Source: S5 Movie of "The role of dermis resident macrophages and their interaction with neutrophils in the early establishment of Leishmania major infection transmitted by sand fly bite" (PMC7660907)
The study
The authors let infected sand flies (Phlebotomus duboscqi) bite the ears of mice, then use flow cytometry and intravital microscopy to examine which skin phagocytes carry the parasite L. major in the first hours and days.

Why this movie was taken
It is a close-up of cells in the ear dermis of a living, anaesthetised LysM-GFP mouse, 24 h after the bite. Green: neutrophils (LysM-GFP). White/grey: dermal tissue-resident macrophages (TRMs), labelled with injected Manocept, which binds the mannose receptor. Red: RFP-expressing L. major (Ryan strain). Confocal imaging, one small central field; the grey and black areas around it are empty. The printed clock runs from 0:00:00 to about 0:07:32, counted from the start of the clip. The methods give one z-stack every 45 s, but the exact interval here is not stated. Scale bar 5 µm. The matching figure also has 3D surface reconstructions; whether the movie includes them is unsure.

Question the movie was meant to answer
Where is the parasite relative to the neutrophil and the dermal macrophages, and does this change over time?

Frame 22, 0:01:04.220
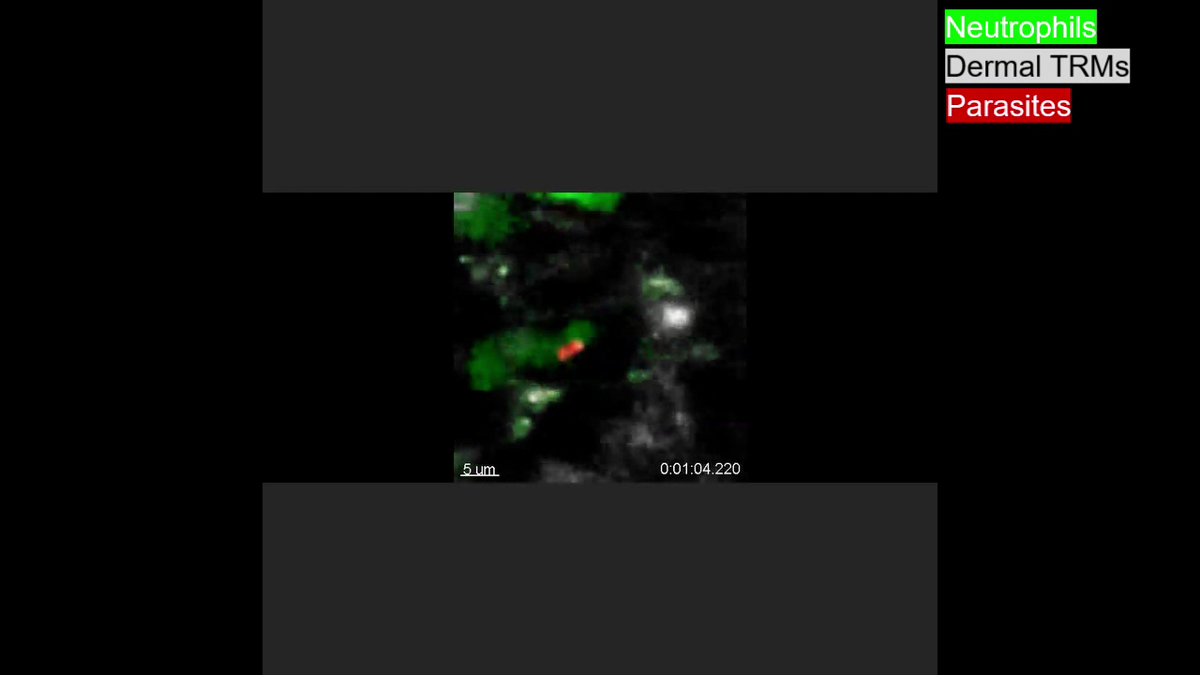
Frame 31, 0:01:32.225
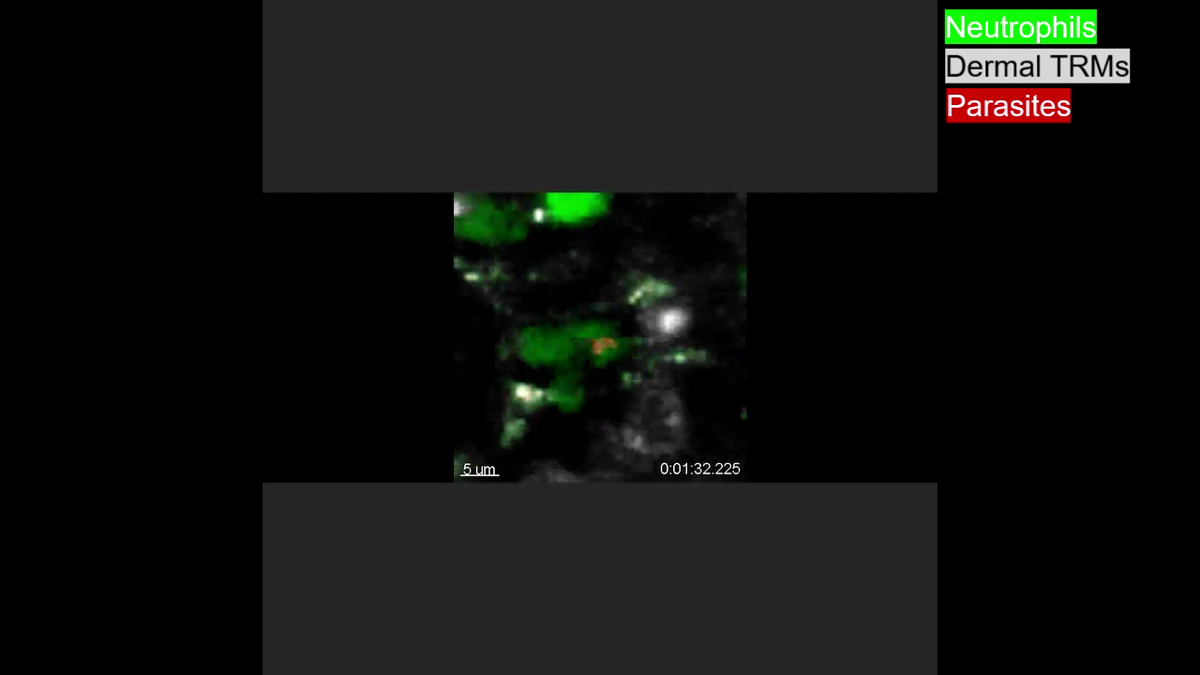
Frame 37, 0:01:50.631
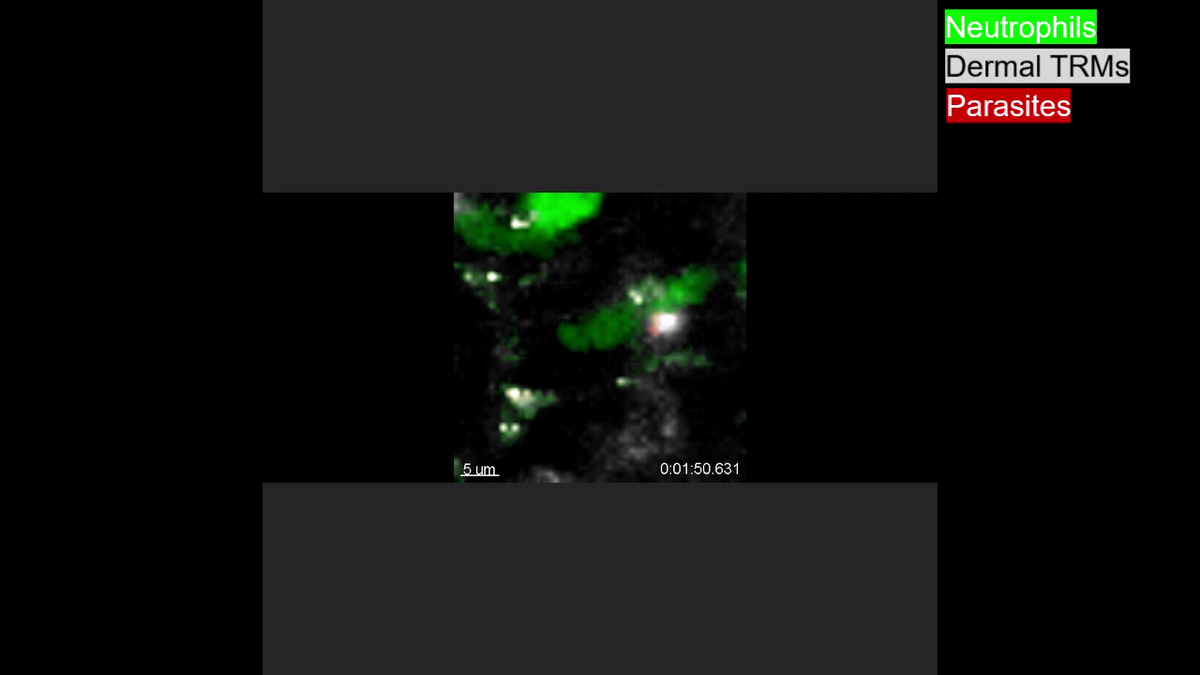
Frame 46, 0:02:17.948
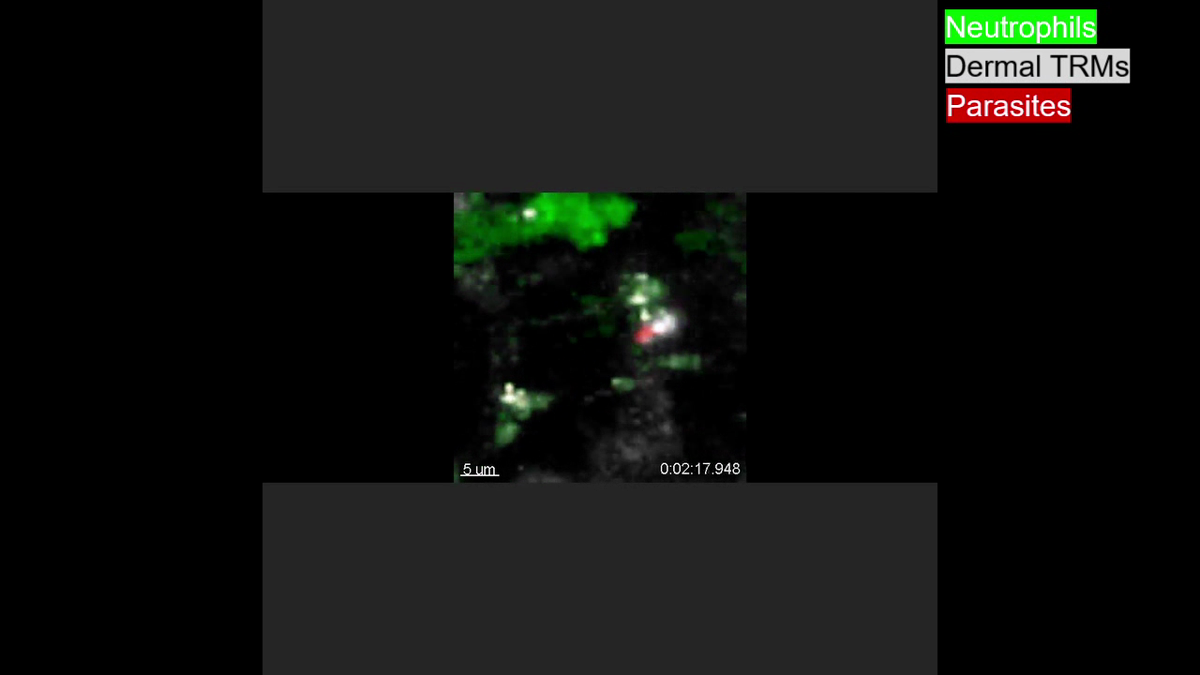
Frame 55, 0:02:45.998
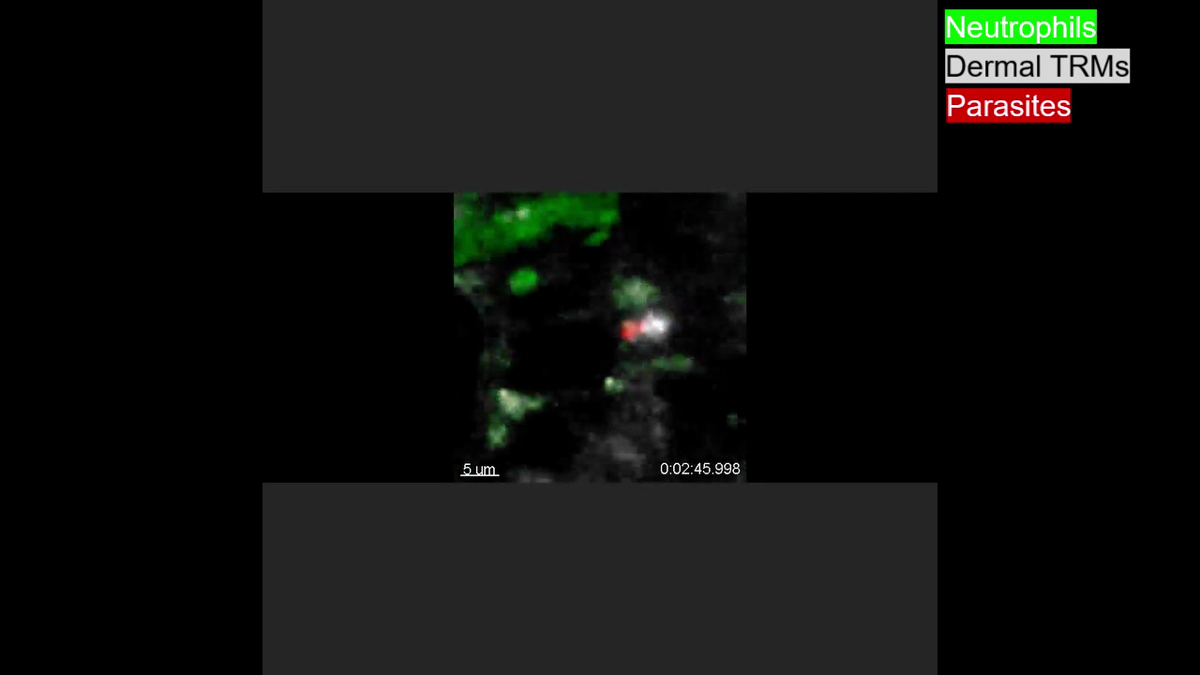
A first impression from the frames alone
A vigorously shape-changing carrier leaves its parasite at a resident macrophage. The frames show the parasite following the carrier through several reversals, reaching the Manocept-positive patch by 1:51, and staying there when almost all carrier GFP is gone at 2:18. The carrier is still broad and coherent at 2:09, with no blebbing or clear fragmentation, so classic uptake of a dying infected neutrophil fits poorly. Transfer from neutrophils to dermal macrophages is already reported. The less expected possibility is release from, or plucking off, a living cell. That is inference: the parasite may have been bound only to the carrier's surface, and sudden lysis between two stacks is possible.

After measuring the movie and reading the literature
Neutrophil leaves a parasite beside a skin macrophage
In one event, a crawling neutrophil carries a Leishmania parasite back and forth, reaches a resident skin macrophage, and disappears from view while the parasite stays fixed there; the paper already shows this as parasite transfer, and whether the neutrophil crawled off alive or burst cannot be told from the movie.

This rests on one parasite in one movie, and the decisive tests (viability, depth, entry into the macrophage) cannot be run on it.

The movie shows what the first reader described. It holds 50 real stacks about 9.2 s apart. A green, shape-changing cell carries a red parasite to and fro for about 90 s; the parasite moves up to 3.8 µm per stack and broadly follows the carrier (r = 0.66 before contact). At 1:41-1:51 the pair reaches the bright Manocept patch, whose white signal nearly hides the parasite until 2:09. The carrier is still one broad body at 2:09, but about 86% of its local green is gone at 2:18 and essentially all by 2:36. The parasite then stays about 3 µm to one side of the patch centre and drifts with the tissue.

What happened to the carrier? The movie offers one control. A second, parasite-free neutrophil crosses the lower field and disappears by 6:27-6:36 near the upper cluster, without touching the patch. Loss from view therefore need not mean engulfment. But it fades over three intervals (124k, 128k, 76k), while the carrier loses 236k in one, the steepest drop of the movie. That weakens the comparison and favours lysis somewhat. A dim lobe appears on the cluster just above the contact site at 2:27, yet the cluster's gain is ordinary: 7 of 49 intervals gain as much.

Bulk engulfment fits poorly. The spot above the patch keeps only about 4% of the carrier's green, a small but real gain, whereas in S6, the paper's single efferocytosis close-up, green persists in the macrophage region for over six minutes. I put departure at about 45%, lysis 30%, no true transfer 15%, engulfment 10%.

Most of this is already the authors' finding. Fig 4A prints the sequence, captions it intercellular transfer, and models the macrophage with parasite but no neutrophil at 2:27. The text separates transfer from efferocytosis with blebbing and speaks of direct transfer, without stating whether the donor lived. Fig 5 shows that many infected neutrophils become apoptotic in vitro. Handover from living neutrophils is documented for fungal conidia in zebrafish; direct L. major transfer in skin has been linked to dying hosts.

What remains is an open question, not a finding: did the donor live? Raw z-stacks from 1:41 to 2:36 would test departure and depth; a death marker would need a new experiment.

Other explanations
Abrupt lysis between 2:09 and 2:18, about 30% (raised). For: the drop is the steepest in the movie; dim scattered green at 2:18; LysM-GFP is cytosolic (established knowledge). Against: no prior rounding or blebbing at this resolution.
Engulfment of the carrier with GFP hidden or quenched, about 10%. For: the spot above the patch gains lasting green, 25.1k (SD 0.9k, stacks 4-10) to 37.8k (SD 2.9k, stacks 18-50), so a little carrier material may be kept. Against: that is only about 4% of the carrier's roughly 290k, and the single S6 event retains much more.
No true transfer, about 15%: the parasite was surface-bound, or lodged in matrix beside or at another depth from the macrophage. For: red lies at the carrier's edge at the start and beside the patch at the end; it is hidden at contact; Methods planes are 3-5 µm apart. Against: it moved with the carrier, and Fig 4A's surface model puts it on the macrophage at 2:27, though that model is a segmentation choice.
Display artefact or splice, under 1%: static structures hold their place across the event and stacks advance regularly.

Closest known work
Nearest: PMC7660907 (source, opened): same event, called transfer and kept apart from efferocytosis. Left as new: only the donor's fate, which is unproven.
PMC6746390 (passages opened): 'shuttling' of fungal conidia from live, mobile neutrophils to macrophages in zebrafish. Same: direct handover from a motile donor. Different: fungus, fish, 20 strict live-spore events with donors followed after departure, against 1 event here and no followed donor.
PMC10443809 (passages opened): L. major passes directly between phagocytes in mouse skin without a detectable extracellular phase, with raised apoptosis and uptake of donor material. Different: established infection, mainly monocyte-derived cells.
PMC8172142 (review, passages opened): describes the source as transmission through efferocytosis.
PMC12443744 (passages opened): viable Francisella-infected human neutrophils are taken up by macrophages in vitro.
PMC4786427 (abstract only, not opened): trogocytosis-associated bacterial spread.
PMC3280984 (abstract only, not opened): dendritic cells capture infected neutrophils in L. major skin infection.

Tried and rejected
My first claim that the second neutrophil vanishes as fast as the carrier: wrong; it takes about three intervals. GFP balance between carrier and cluster as proof of departure: rejected, since gains of that size occur in 7 of 49 intervals. Absence of blebbing as proof of life: rejected, since resolution and sampling cannot exclude sudden lysis. The round green body from 2:36 near the upper left as a carrier fragment: 8-12 µm from the carrier's last position and absent at 2:27, so origin unknown. The green-grey spot above the patch as the engulfed carrier: it existed before contact, though its gain of about 12.6k is real. Neutrophil speed as a viability test: rejected, because the 9.2 s clock and the 45 s in Methods differ about fivefold.

